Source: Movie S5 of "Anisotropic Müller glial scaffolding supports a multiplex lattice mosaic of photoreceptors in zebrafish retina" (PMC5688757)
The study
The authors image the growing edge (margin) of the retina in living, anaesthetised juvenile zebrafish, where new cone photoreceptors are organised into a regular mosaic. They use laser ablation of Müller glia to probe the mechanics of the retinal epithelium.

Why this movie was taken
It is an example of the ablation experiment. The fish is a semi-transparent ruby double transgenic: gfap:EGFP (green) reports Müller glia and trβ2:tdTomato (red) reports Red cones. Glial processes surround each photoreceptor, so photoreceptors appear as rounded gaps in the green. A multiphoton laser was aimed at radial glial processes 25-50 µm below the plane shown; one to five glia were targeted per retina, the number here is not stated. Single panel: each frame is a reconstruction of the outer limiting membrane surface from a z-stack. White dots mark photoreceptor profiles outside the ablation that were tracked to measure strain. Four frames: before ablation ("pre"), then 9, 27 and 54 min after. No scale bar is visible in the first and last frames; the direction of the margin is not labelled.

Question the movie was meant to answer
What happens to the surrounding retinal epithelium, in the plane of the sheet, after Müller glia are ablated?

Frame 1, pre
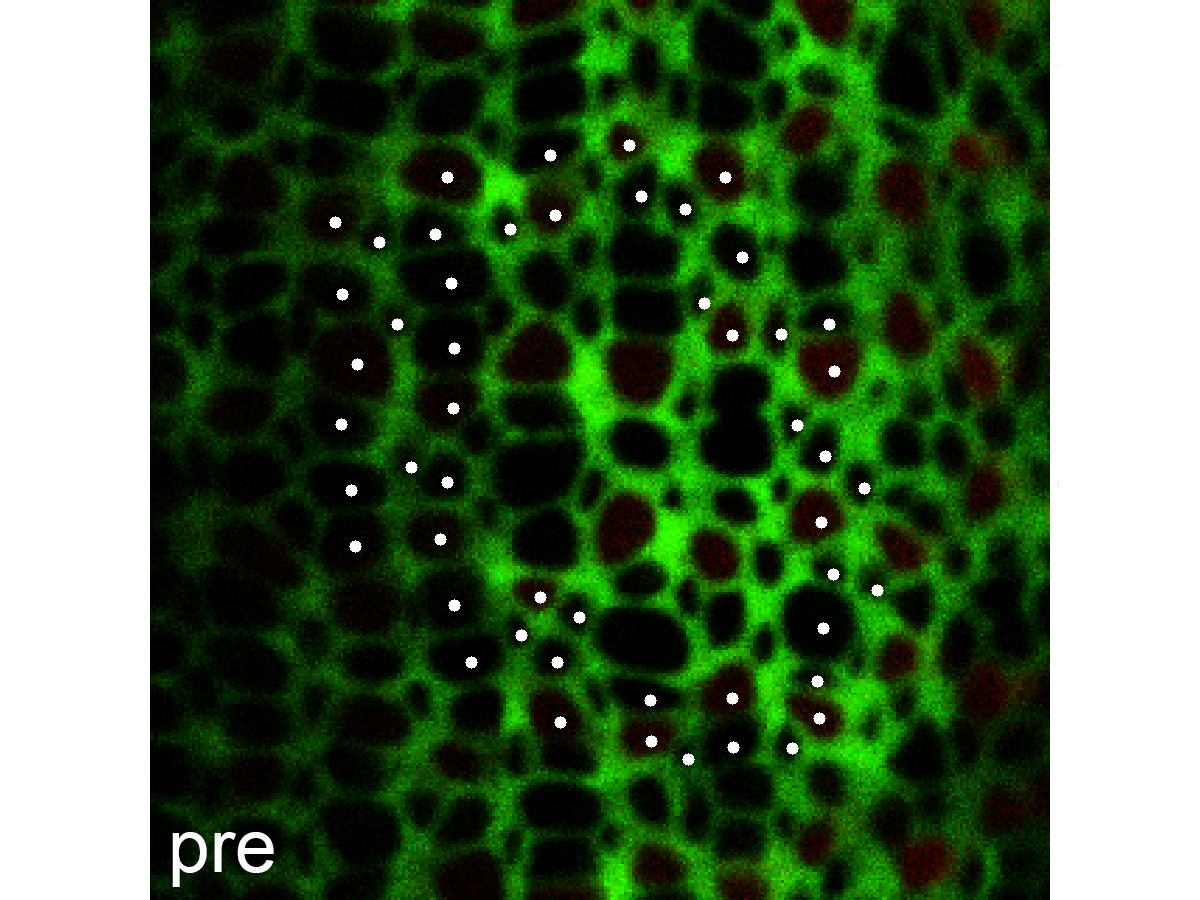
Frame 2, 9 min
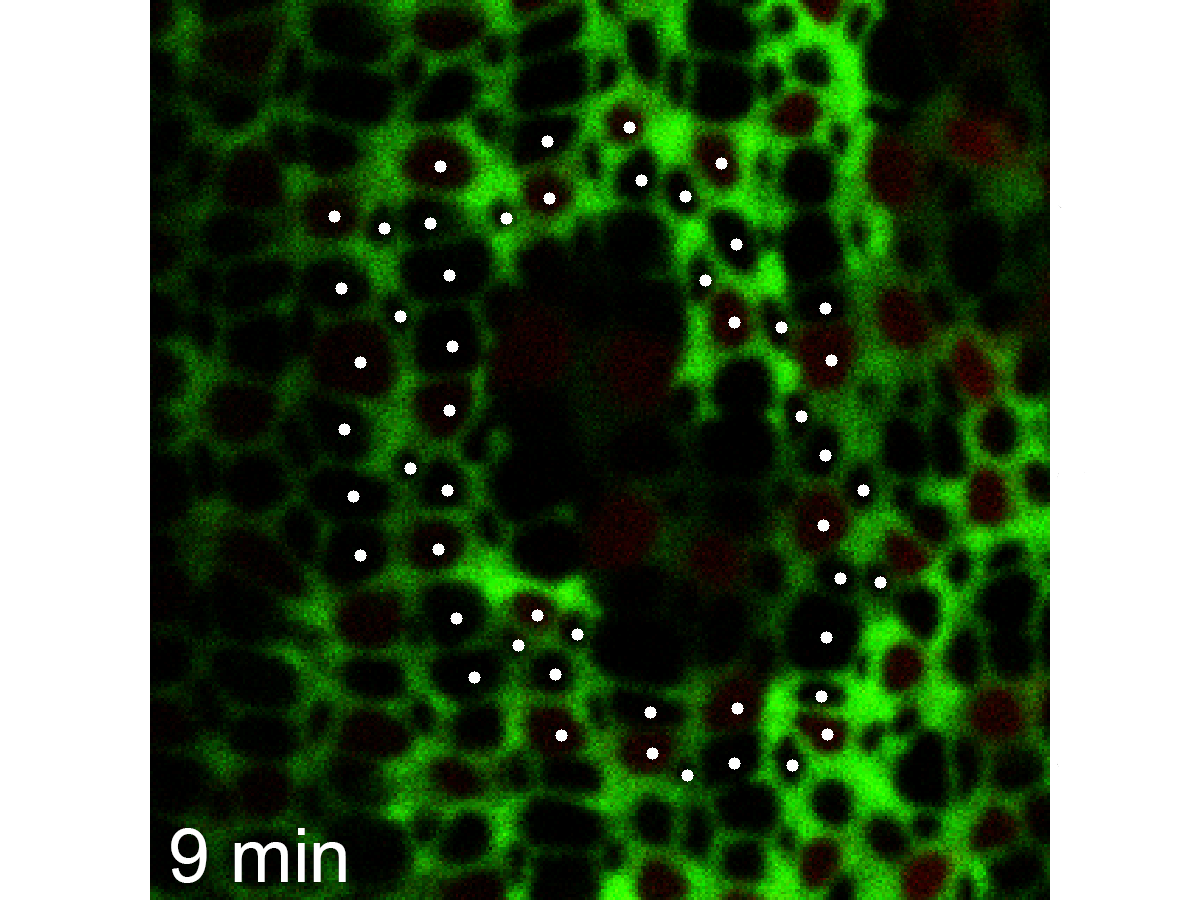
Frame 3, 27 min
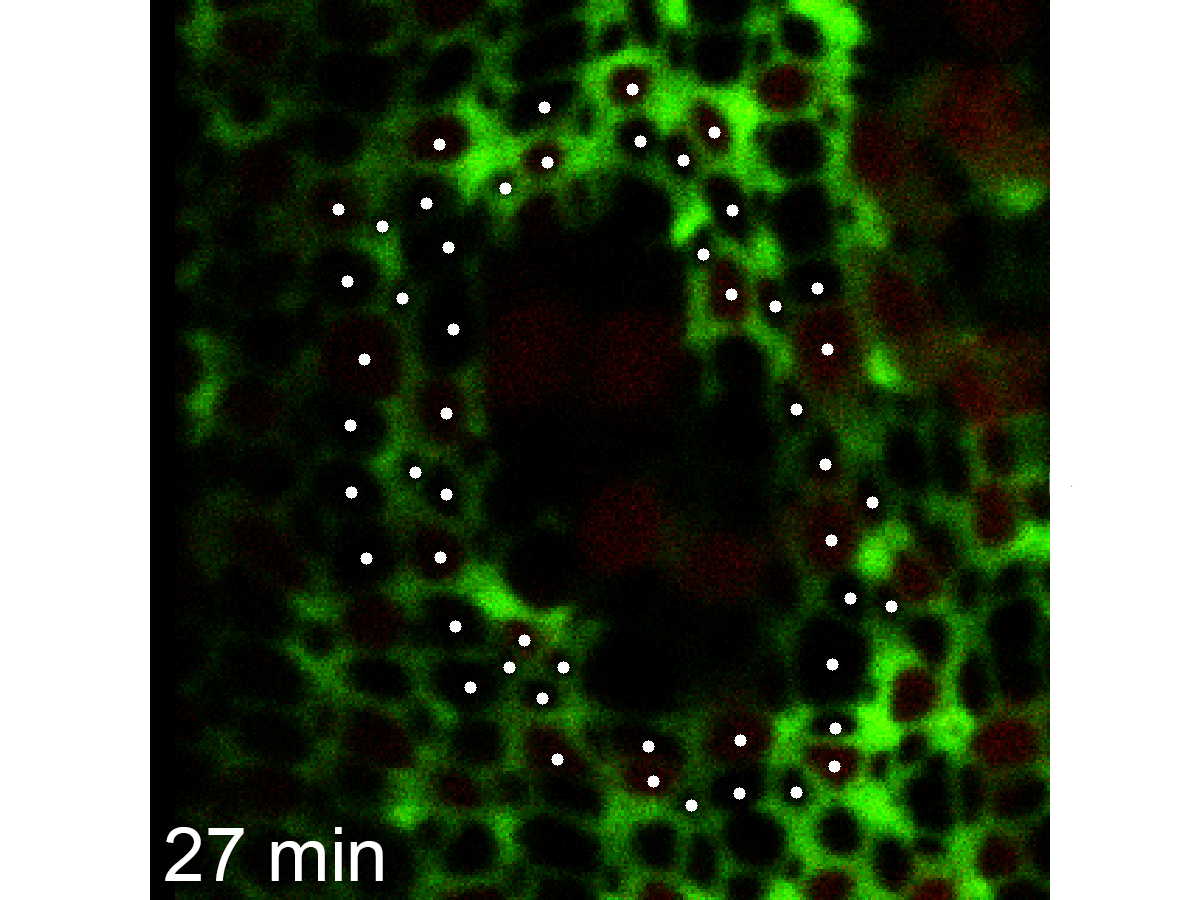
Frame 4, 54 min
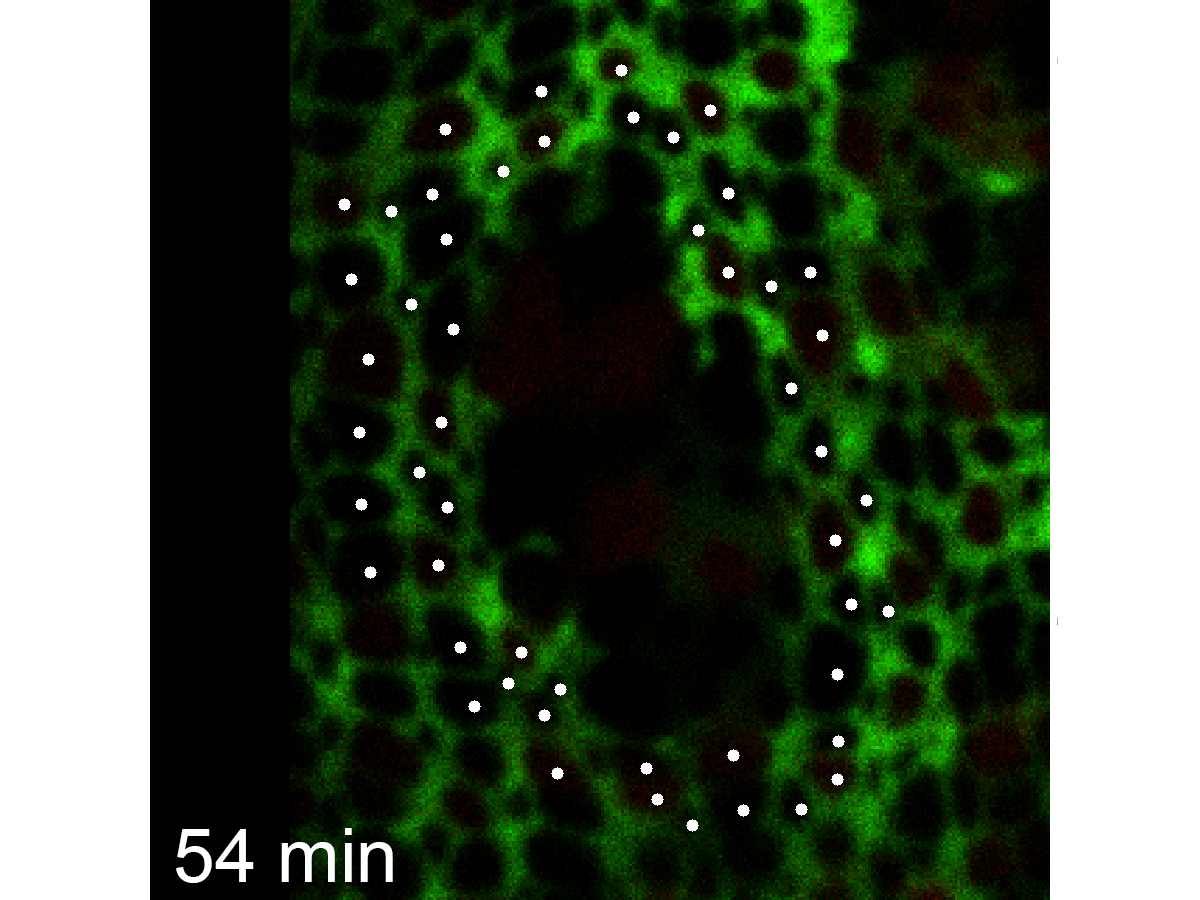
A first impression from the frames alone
Stretch is concentrated in a few cell-to-cell intervals of the bordering column, while neighbouring intervals barely change. Rough dot-to-dot measurements show two consecutive intervals, beside the touching Red cone pair, growing by about 40% and 50% by 54 min. Other intervals in the same column stay within a few percent, and one near the patch end shortens by about 10%. In the next column out, every interval lengthens modestly, by about 5-25%. The notes treat the column as a unit (about 22%), but the strain is patchy near the wound and smoother one column away. Inference: either some photoreceptors are softer or lost more of their glial wrap, or the driving force is focused at the level of the broadened Red cones. If cone subtypes differ in stiffness, the mosaic would be a mechanically heterogeneous lattice.

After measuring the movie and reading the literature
Uneven stretch beside a hole in retinal glia
After support glia were killed in one living fish retina, the cells along one side of the hole stretched unevenly, most of it around a single photoreceptor, while the far side and the next column out stretched about evenly; why is not settled.

Killing Müller glia leaves a hole in the glial sheet, and the surrounding retina lengthens along the cone columns. Is that lengthening shared evenly by the cells bordering the hole? One retina is available, and no other ablation or control movie is supplied, so neither repetition nor cause can be tested.

Tracking the authors' 51 dots closely reproduces their affine result: along-column strain 1.06, 1.18, 1.26, almost none across (Fig. 6). Within it, the left bordering column is uneven. At 54 min its seven intervals change by -9, +39, +56, +15, +2, +26 and +2%. The opposite flank gains 24-36% except its last interval, and the next column out 4-22%. At 9 min the left column is uniform, so the unevenness develops later. Its 54 min spread, 21%, exceeds the 7-10% expected from 2-3 px jitter. Segmentation without dots keeps the two long intervals (+46, +42%) but reduces the +26% one to +12%. Both share one photoreceptor, an inferred Green cone, whose septum-to-septum length grows about 73%. Neighbours are not inert: several elongate or narrow while their centres separate less. So the claim holds for 2 of 7 intervals around one cell, not as "neighbours barely change".

The best account is ordinary relaxation around an irregular hole with a local focus. A smooth field predicts +27 and +33% for the pair, leaving a local excess and missing the low intervals beside it. Loss of patch-side glia is the leading candidate for the focus. That cell has the lowest patch-side EGFP peak after ablation, and across its seven-cell column less EGFP goes with more stretch (rho -0.79 at 9 min, -0.93 at 27 min; corrected p=0.02), with or without that cell.

Three results count against it. The opposite flank does not repeat it. Pooling both flanks (n=13) gives only -0.52 at 9 min (p=0.07) and -0.06 at 54 min. The patch-to-outer EGFP ratio already correlates with later stretch before ablation (pooled -0.78), so position or pre-existing glial pattern may be responsible. Cone subtype is not supported: like pairs disagree. The broadened Red cone lies level with the same cell and cannot be separated.

The paper pools this unevenness into residuals reaching 23% of neighbour spacing and states that tracked cells stayed fully wrapped. Uneven deformation near a lesion is known elsewhere. What remains new is small: a location, and a delay, in one sample. The z-stacks of the eight ablated retinas would decide it.

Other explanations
1. Smooth strain peaking mid-flank: contributes for certain; as whole account about 30%. A cubic field predicts +27 and +33% for the pair, leaving +12 and +23%, and over-predicts the next two (+31 and +20% against +15 and +2%). The right flank, nearly even at +24 to +36%, does not need a local cause.

2. Pre-existing glial pattern or position beside the hole, not wrap loss: open. Supported by the pre-ablation ratio correlation.

3. Subtype stiffness: about 5%. Subtypes are inferred from Red label and mosaic order. Green-UV -9, +39, +2% left, +30, +26% right; Red-Green +56, +26% left, +36, +24, +3% right; Red-Blue +15, +2% left, +36, +36% right. Uniform strain at 9 min also argues against it.

4. Dot placement or faint septum: about 10%. The septum above dot 19 is about 6 grey levels at 27 min against 17 pre, but clear at 54 min. Segmentation reproduces the pair, not the split.

5. Force at the broadened Red cone: about 5%. It lies level with dot 19, so it cannot be separated.

6. Scan drift or local tilt: row-wise drift would stretch the outer column equally, and it gains only 14-18% there. Local tilt is untested without the z-stack.

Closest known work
Nearest: PMC5688757 (source, opened): same cells, same anisotropic stretch, with a growing non-affine residual. Left as new: where in this one retina the unevenness lies, and that it appears after 9 min.
PMC3994776 (passages opened): fly embryo wounds; front-row cells lengthen about 30% and several rows stretch. Same: bordering cells deform near a hole. Differs: active closure, stretch towards the wound, no glial wrap.
PMC2324012 (passages opened): laser-triggered contraction of one osteoblast gives uneven strain, about 20% near it. Same: uneven near-field. Differs: culture, contraction.
PMC3426565 (passages opened): cone-packing model; I saw no subtype stiffness in them.
PMC7771878 (passages opened): mosaic defects; no ablation strain in them.
PMC3785414 (abstract opening only): Müller ablation in mouse; no planar strain seen there.

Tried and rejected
Subtype stiffness: like pairs disagree.
Pure dot jitter: 9 min spread too small, 54 min spread too large.
Purely smooth field: leaves +23% and over-predicts the neighbours.
Row-wise scan distortion: outer column lacks it.
Wrap loss as a general rule on both flanks: right flank and pooled raw test fail, and the ratio form is already present before ablation.
Fixed-threshold outlines in the dim outer column: profiles merge, values not used.

